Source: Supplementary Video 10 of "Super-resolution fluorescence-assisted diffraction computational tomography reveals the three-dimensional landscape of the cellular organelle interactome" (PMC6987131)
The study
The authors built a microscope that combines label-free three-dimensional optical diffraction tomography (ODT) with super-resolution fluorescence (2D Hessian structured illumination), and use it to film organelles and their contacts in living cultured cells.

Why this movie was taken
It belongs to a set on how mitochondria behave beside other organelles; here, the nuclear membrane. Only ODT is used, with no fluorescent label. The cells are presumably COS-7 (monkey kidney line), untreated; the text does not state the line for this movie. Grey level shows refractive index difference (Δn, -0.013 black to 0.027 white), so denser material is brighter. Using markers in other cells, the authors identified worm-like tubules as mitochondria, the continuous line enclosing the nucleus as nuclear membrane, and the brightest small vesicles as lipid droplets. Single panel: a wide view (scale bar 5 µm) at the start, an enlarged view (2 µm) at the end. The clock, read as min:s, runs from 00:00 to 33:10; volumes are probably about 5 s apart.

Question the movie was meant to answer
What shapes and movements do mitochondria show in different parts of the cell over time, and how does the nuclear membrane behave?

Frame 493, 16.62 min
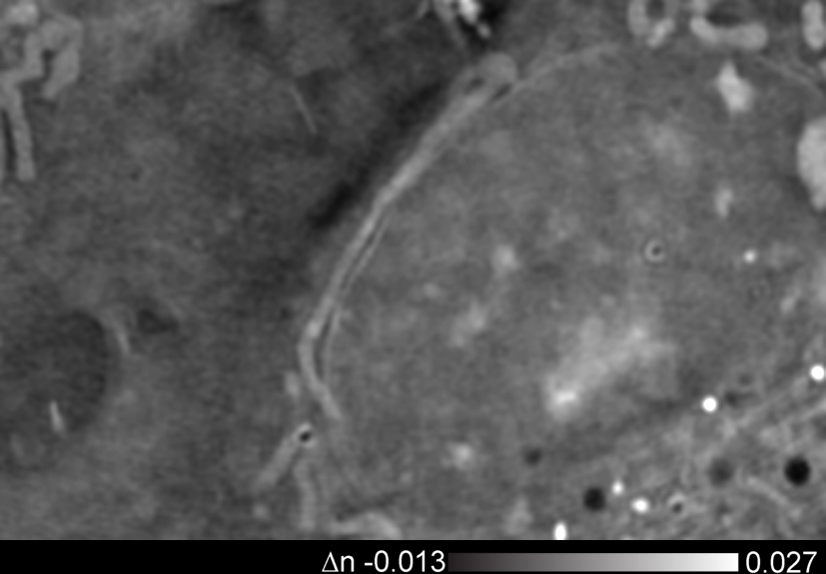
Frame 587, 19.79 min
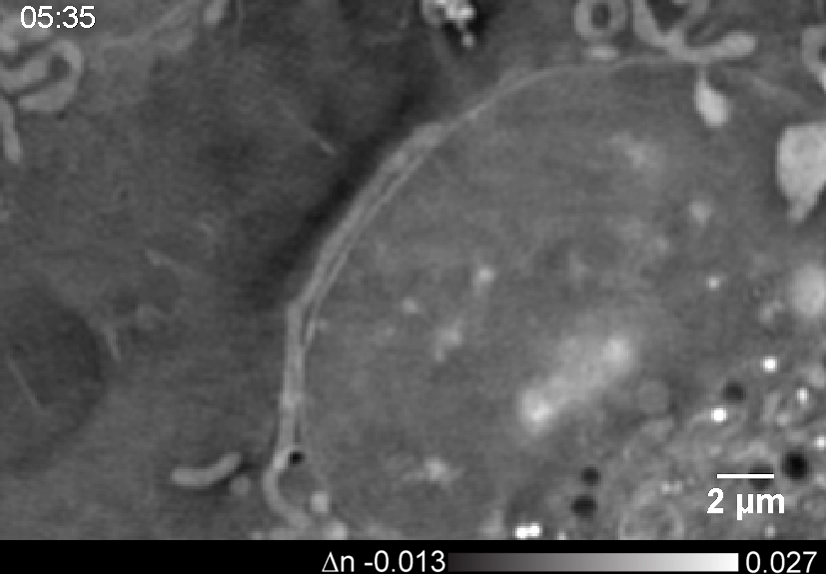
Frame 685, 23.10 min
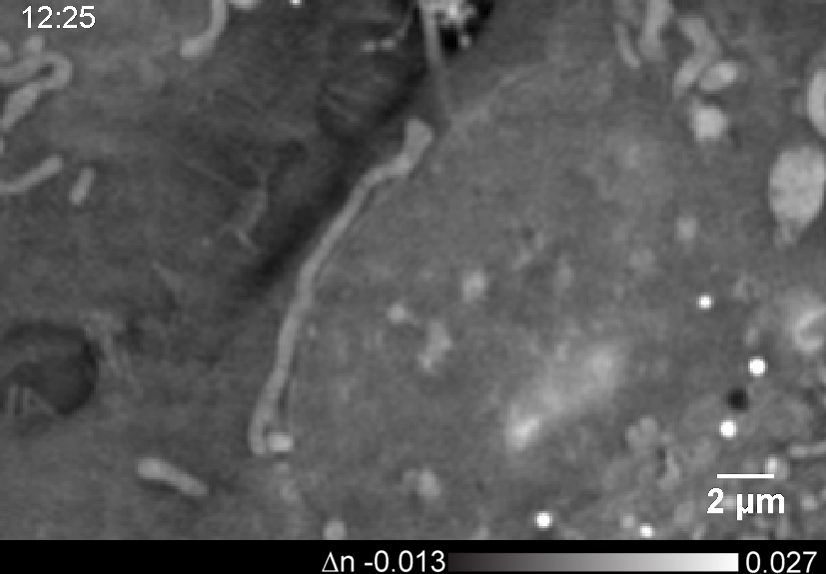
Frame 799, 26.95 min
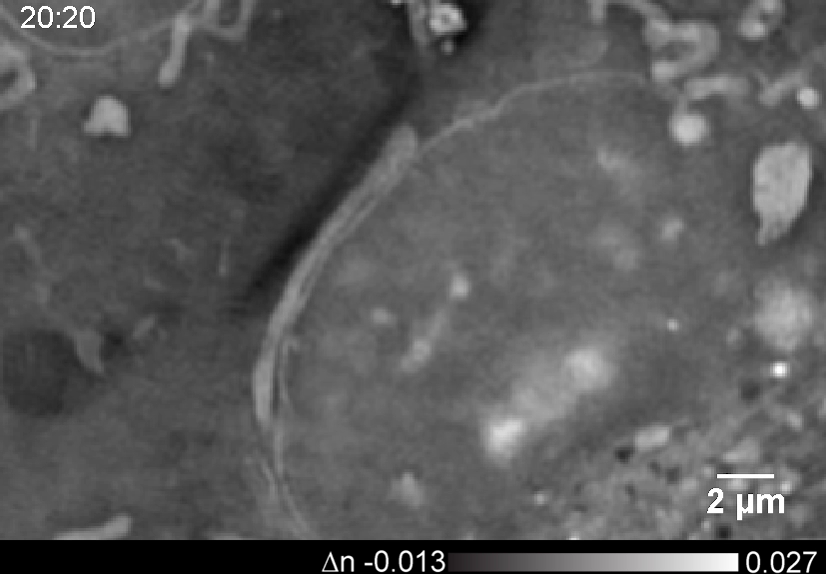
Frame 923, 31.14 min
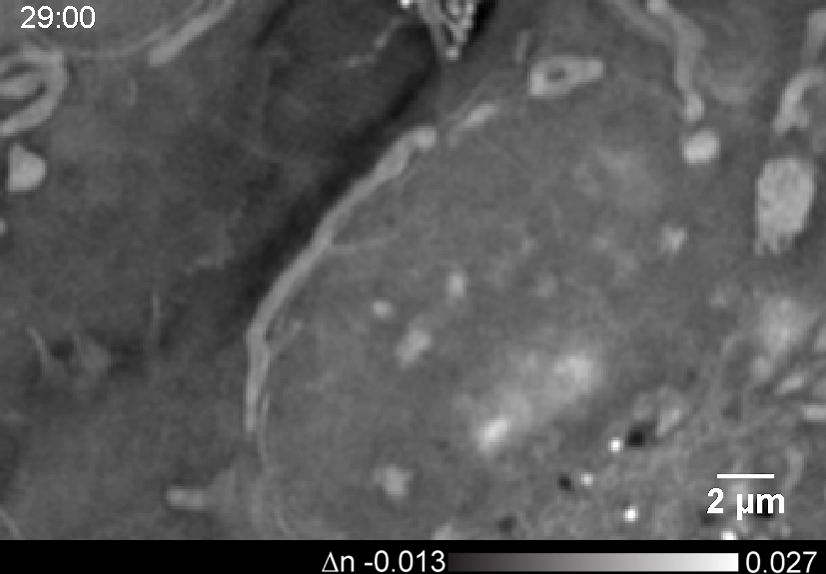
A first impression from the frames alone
A droplet-like granule stays in register with the nucleus for about 17 min, then slides roughly 2 µm. Seen in the frames: one small bright granule holds almost the same offset from the elongated nucleolus from 01:50 to about 19:20, while the whole nucleus drifts. Between about 19:20 and 25:15 its offset changes by roughly 2 µm toward the droplet cluster (estimated by eye). It is brightest at 12:25 and 17:25, when the envelope looks weakest, and dim or lost at 23:15, so it probably lies at a different depth from the envelope line. Established: nuclear lipid droplets exist in some mammalian cells, and cytoplasmic droplets can contact the outer nuclear membrane. Inference: it is a droplet held on the upper or lower nuclear surface, or less likely inside the nucleus, and it is later released. The notes treat droplets only as shuffling cytoplasmic bodies.

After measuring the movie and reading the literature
A fat droplet parked over the nucleus
In one cell, one tiny bright granule, very likely a fat droplet, moved along with the nucleus for about 20 minutes and then hopped about 0.9 µm within one sampled step (about 8 seconds or less); it most likely lay on the nuclear surface, but its depth could not be tested.

Three tests decide the interpretation and could not be run: depth, a lipid dye, and a nuclear membrane marker, all in this cell. What follows rests on one granule in one cell.

The granule and its hold are real. With every frame registered on the nucleus, the spot is already in place at 00:00 and stays until 19.8 min while the nucleus drifts 2 µm. Linking in the wide view, the same recording, gives a 19.9 min track with 0.20 µm scatter in this nucleus's frame and 0.69 µm in that of the nearly static neighbour. It follows the nucleus.

The ending is not a slide. Between two sampled frames (791 and 793) the spot appears 0.90 µm away, with nucleoli unmoved. It rests, wanders, runs about a micrometre near 24 min, rests 1.9 µm from its first site and vanishes near 28 min. It is dimmer after the hop, so identity across it is likely but not proven.

The hold is loose. The granule wanders more than all nine nuclear foci measured. With one pipeline for all, it is stiller than all 97 tracks in the adjacent cluster: 0.049 against a median of 0.45 µm² at 84 s. The stillest cluster track, at 0.055, comes close. An object lying on the nuclear surface would behave so; mitochondria over a neighbouring nucleolus show that cytoplasm enters this section nearby. An object inside the nucleus or in a fold is not excluded.

Such stillness looks ordinary. In the one lipid-dye movie tracked, droplets over the presumed nucleus are about three times stiller than others, in four of four box placements and among isolated droplets. Against a simple rule, droplets over the second nucleus of the present movie creep (0.14 µm²). The 20-min hold and hop was not seen in the other five movies opened, four of which were only viewed.

The source paper uses this movie for mitochondria along the nuclear membrane. Fig. 4a's enlargements miss the granule, and neither Fig. 3, Fig. S10 nor the passages read describe a droplet held at the nucleus. Envelope-associated droplets, droplets pressed into nuclei and confinement alternating with runs are all known. What remains new is one residence time in the nuclear frame.

Verdict: observation confirmed, with start time and ending corrected. A droplet on the nuclear surface is likely (about 0.7); attachment and release are untested. Modest interest.

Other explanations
1. Droplet inside the nucleus (inner-membrane or nucleoplasmic), about 0.15. For: within the outline, in the nucleolar plane, follows the nucleus. Against: looser than 9 of 9 foci; 0.9 µm hop in one interval; steps lead toward the cytoplasmic cluster. Not excluded.
2. Droplet in a cytoplasm-lined (type II) envelope invagination, about 0.1. For: would give both confinement and a nucleolar depth. Against: no fold seen at the site, but a fold along the optical axis could be missed.
3. Different granules at the hop or later steps, about 0.05 as the whole account. The hold is one continuous spot. Frame 791 shows only the old site and 793 only the new one, but the spot is dimmer afterwards, so identity across the hop is likely, not proven.
4. Focus or registration artefact: rejected for the hold and hop. Brightness changes may still be focus.
5. Dense non-lipid granule: unlikely at this index, not formally tested.

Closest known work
Nearest: PMC12084420 (opened, passages): droplets associated with the nuclear envelope in human A431 cells face the cytoplasm and associate with type II invaginations. Same: droplets at the envelope. Differs: chemistry and correlative EM; no residence time against a moving nucleus in the passages read.
PMC10582609 (opened, passages): in well-fed cells droplets stay within <1 µm² over 300 s; in starved cells they alternate between confinement and fast straight runs. Same: hold then hop. Differs: no nuclear frame.
PMC3849021 (opened, passages): serial EM of one human liver biopsy; of 466 droplet-containing hepatocytes, 60 (13%) had a nucleus deformed by or partly surrounding a cytoplasmic droplet and 4 (0.9%) a truly nuclear one. Static.
PMC12727127 (opened, passages): label-free holotomographic droplet tracking for one hour in microglia; senescence question.
Not opened, abstracts only: PMC7266991, PMC11077042, PMC6349838 (nuclear droplets).
Left as new: only the duration, about 20 min in the nuclear frame, and the abrupt end, for one granule.

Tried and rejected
Focus jump as cause of the hop: rejected, nucleoli unmoved. Rotation as cause of apparent motion: about -3 to +1 degrees, corrected. First cluster comparison used different pipelines and frames (granule 0.039, cluster 0.54 µm²); replaced by the same-pipeline test, which narrows the gap to about nine times the median with a close minimum. Maxima after 28 min are background. Dimmer tracks in the second nucleus are mostly nucleoli or chromatin and long tracks at the scale bar are static marks; discarded. Against the reading: second-nucleus droplets creep. Limits: crowded linking in the cluster can split tracks; the Video 5 nucleus is judged from visible nucleoli, without a nuclear marker; one Video 5 cell.

